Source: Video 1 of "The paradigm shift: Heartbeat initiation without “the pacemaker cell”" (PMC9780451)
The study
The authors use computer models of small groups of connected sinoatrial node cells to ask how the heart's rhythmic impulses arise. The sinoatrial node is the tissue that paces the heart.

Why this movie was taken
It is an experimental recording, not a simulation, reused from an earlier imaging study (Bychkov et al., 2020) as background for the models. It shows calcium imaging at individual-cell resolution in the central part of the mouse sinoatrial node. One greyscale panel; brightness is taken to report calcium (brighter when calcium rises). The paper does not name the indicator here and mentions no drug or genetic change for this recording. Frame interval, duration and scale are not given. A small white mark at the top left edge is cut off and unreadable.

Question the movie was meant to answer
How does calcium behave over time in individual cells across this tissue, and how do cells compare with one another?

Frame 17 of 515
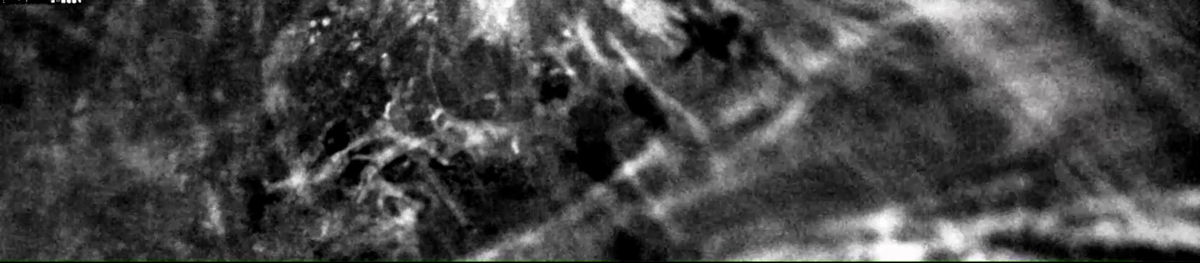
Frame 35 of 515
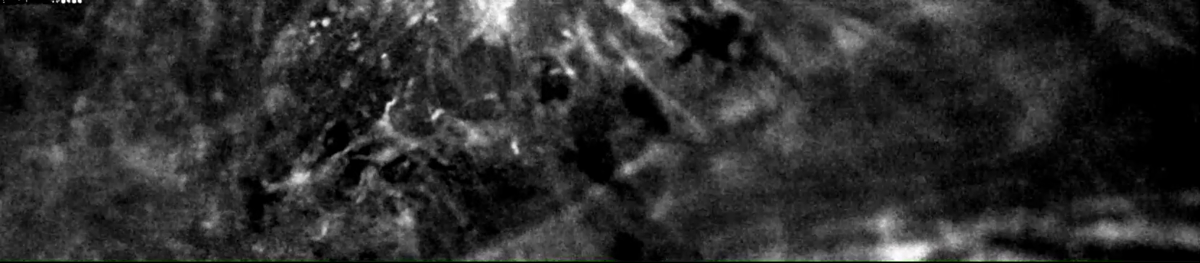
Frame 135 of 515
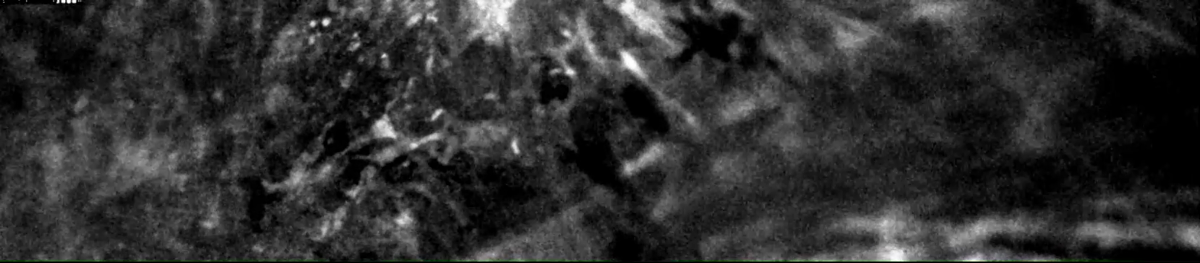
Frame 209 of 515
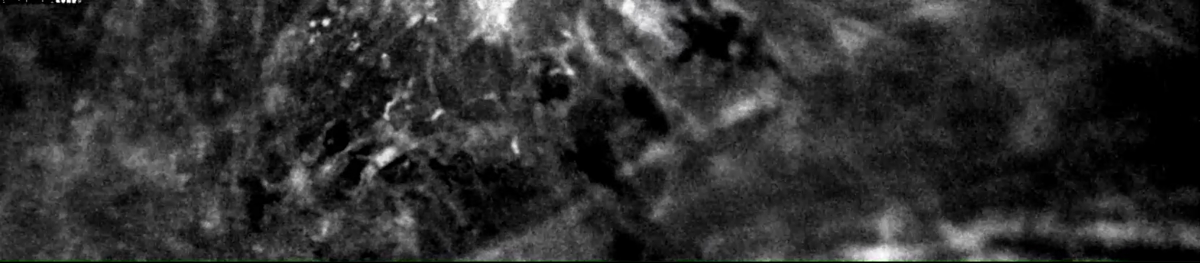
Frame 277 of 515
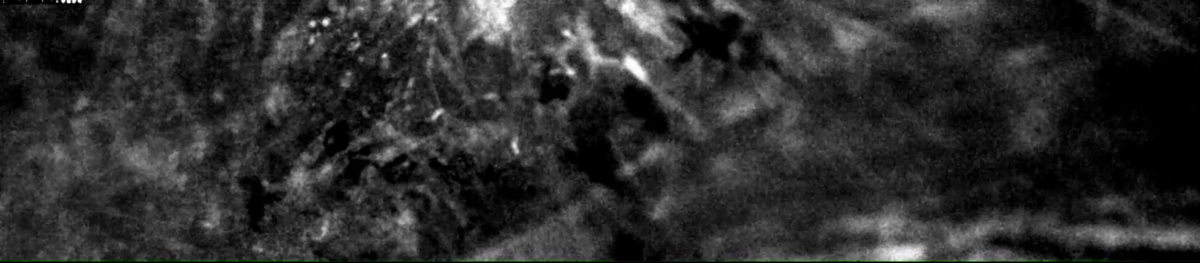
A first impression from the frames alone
Neighbouring strands alternate in opposite phase for 15 beats while the band stays regular. Seen in frames: the curved strand is strong near 15, 89, 147, 221, 294, 353, 426 and 485. The arc and lower oblique strand are strong near 45, 118, 191, 250, 324, 393 and 456. The order never slips, and the main band (kymograph) does not alternate. Established: calcium alternans can differ in phase between regions, and poorly coupled excitable cells can follow every second impulse. Inference: the strands may fire only on alternate beats, may fire each beat with alternating release, or may be captured in turn through a shared branch that leaves one refractory. Two strands sharing alternate beats of one pacemaker would be a notable division of labour in the node.

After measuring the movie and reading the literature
Neighbouring pacemaker-tissue strands take turns on alternate heartbeats
In one calcium movie of mouse heart pacemaker tissue, 37 patches of thin strands brighten strongly on only every second beat of a steady rhythm, 16 on one set of beats and 21 on the other, and none swaps during the 15 beats.

Cause first: voltage, pacing rate and ablation cannot be tested here, so the mechanism below is inference.

The mouse sinoatrial node in this movie beats 15 times, about 34 frames apart, with no long-short alternation. Against this rhythm many thin strands alternate. The curved strand is bright on beats 1, 3, 5 and so on; the arc and lower oblique strand on beats 2, 4, 6. None of the three slips. Alternation covers 17% of pixels, against under 0.1% when beats are shuffled. It forms 37 patches, 16 of one parity and 21 of the other, and all 37 keep their order throughout. Opposite parities lie side by side while image position and sharpness are equal on both kinds of beat, so focus motion cannot produce it.

Are weak beats real small responses? In the three named strands, hardly: after ring subtraction they carry 4-7% of the strong-beat signal, and the visible small beats match out-of-focus light from neighbours. Across the field the answer is mixed. Of 31 usable patches, 9 are near zero, 10 keep a fifth to a half of the strong response, and 12 read negative because the surrounding ring is brighter.

For the three strands I favour 2:1 capture: a weakly driven or slowly recovering strand answers every second impulse. A V-shaped cell in the same field drifts at its own rate of about 60 frames, so weak coupling is plausible. Calcium release failing on alternate beats remains a serious rival, especially where weak responses persist. Alternating patches tend to have longer transients, but their range overlaps that of 1:1 patches, so this does not prove long refractoriness. Many also rise later than the band.

Division of labour through a shared branch is not supported. Nearby separate patches have opposite parity as often as chance (23 of 43 pairs, p=0.40). A nearest-neighbour test that favoured it is biased by segmentation. Strands falling independently into either parity would look the same.

Video 2, another field, shows no alternation beyond chance over five beats, while the same index detects it in five beats of this movie.

The source paper says only that cells here fire at different rates and rhythms. Its model cell in Figure 1B answers alternate cycles at weak coupling, and the text names 'alternations', without linking this to the movie. What is left as new is fixed opposite parity measured in tissue. The 2020 paper that first presented the recording could not be opened and may already describe it. I class it as a new case of known 2:1 or discordant behaviour.

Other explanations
1. Calcium-release alternans (an action potential each beat, release alternating): about 30% for the named strands, higher for patches with remainders. For: 10 of 31 patches keep a weak-beat response; no voltage. Against: near-zero weak beats in 3 of 3 named strands. A mixture is plausible.
2. Motion, focus, bleed-through or display: under 3%. Both parities occur side by side; no shift or sharpness difference. Bleed-through creates false small beats, not the alternation.
3. Cycle-length alternation of the driver: under 2%.
4. Shared branch or mutual exclusion ('division of labour'): about 5%. Pairs with 12-40 px gaps: 23 of 43 opposite (53%) vs 50% chance, p=0.40; 12-60 px: 31 of 66 (47%), p=0.77. A nearest-neighbour test gave 84%, p=0.001 for it, but is biased because touching same-parity pixels merge into one patch. A rule at one junction is not excluded.
5. One strand driving another 2:1: untestable, onset differences are near the frame interval.

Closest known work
Nearest opened: PMC9780451 (source). Same: a model cell answers 2:1 at weak coupling, and SAN cells are said to fire at different rates. Left as new: measured beat-by-beat parity locking in tissue, both parities interleaved, 37 patches, no slip.
PMC9665107 (Bychkov 2020, NOT opened, unavailable): may describe half-rate or antiphase cells; the main uncertainty.
PMC9091312 (opened, passages): reports from Bychkov 2020 that many SAN cells fire at various rates, irregularly or not at all, and that clusters work at different frequencies; no 2:1 parity in passages read.
PMC7641277 (opened, passages): nonfiring cells in mouse SAN explants imaged with Fluo-4; silent episodes, not alternate beats.
PMC8259512 (opened, passages): regular, irregular and burst firing; no alternate-beat firing.
PMC13174630 (opened, passages) and PMC9750028 (opened, word search, no match): nothing matching.
PMC5655020, PMC3877395, PMC3390356 (abstracts only): spatially discordant alternans, out-of-phase regions of cardiac tissue; same in opposite phase, different in tissue and scale.

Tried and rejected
Motion/focus by parity: no difference. Beat shuffles: alternation vanishes. Interval alternation: none. Gap-matched antiphase enrichment: none; nearest-neighbour p=0.001 discarded as biased. Spectral map: leakage from f/2, area fractions not used. Cell-shape projection: weak-beat 0.07±0.05 (curved) and -0.02±0.02 (oblique) but -0.23±0.02 for the arc and as far as -0.75 and +0.49 elsewhere, so not relied on. All-or-none firing in every patch: rejected, 9 of 31. Long transients as proof of refractoriness: withdrawn, ranges overlap. Tight onset within 1.5 frames: withdrawn.

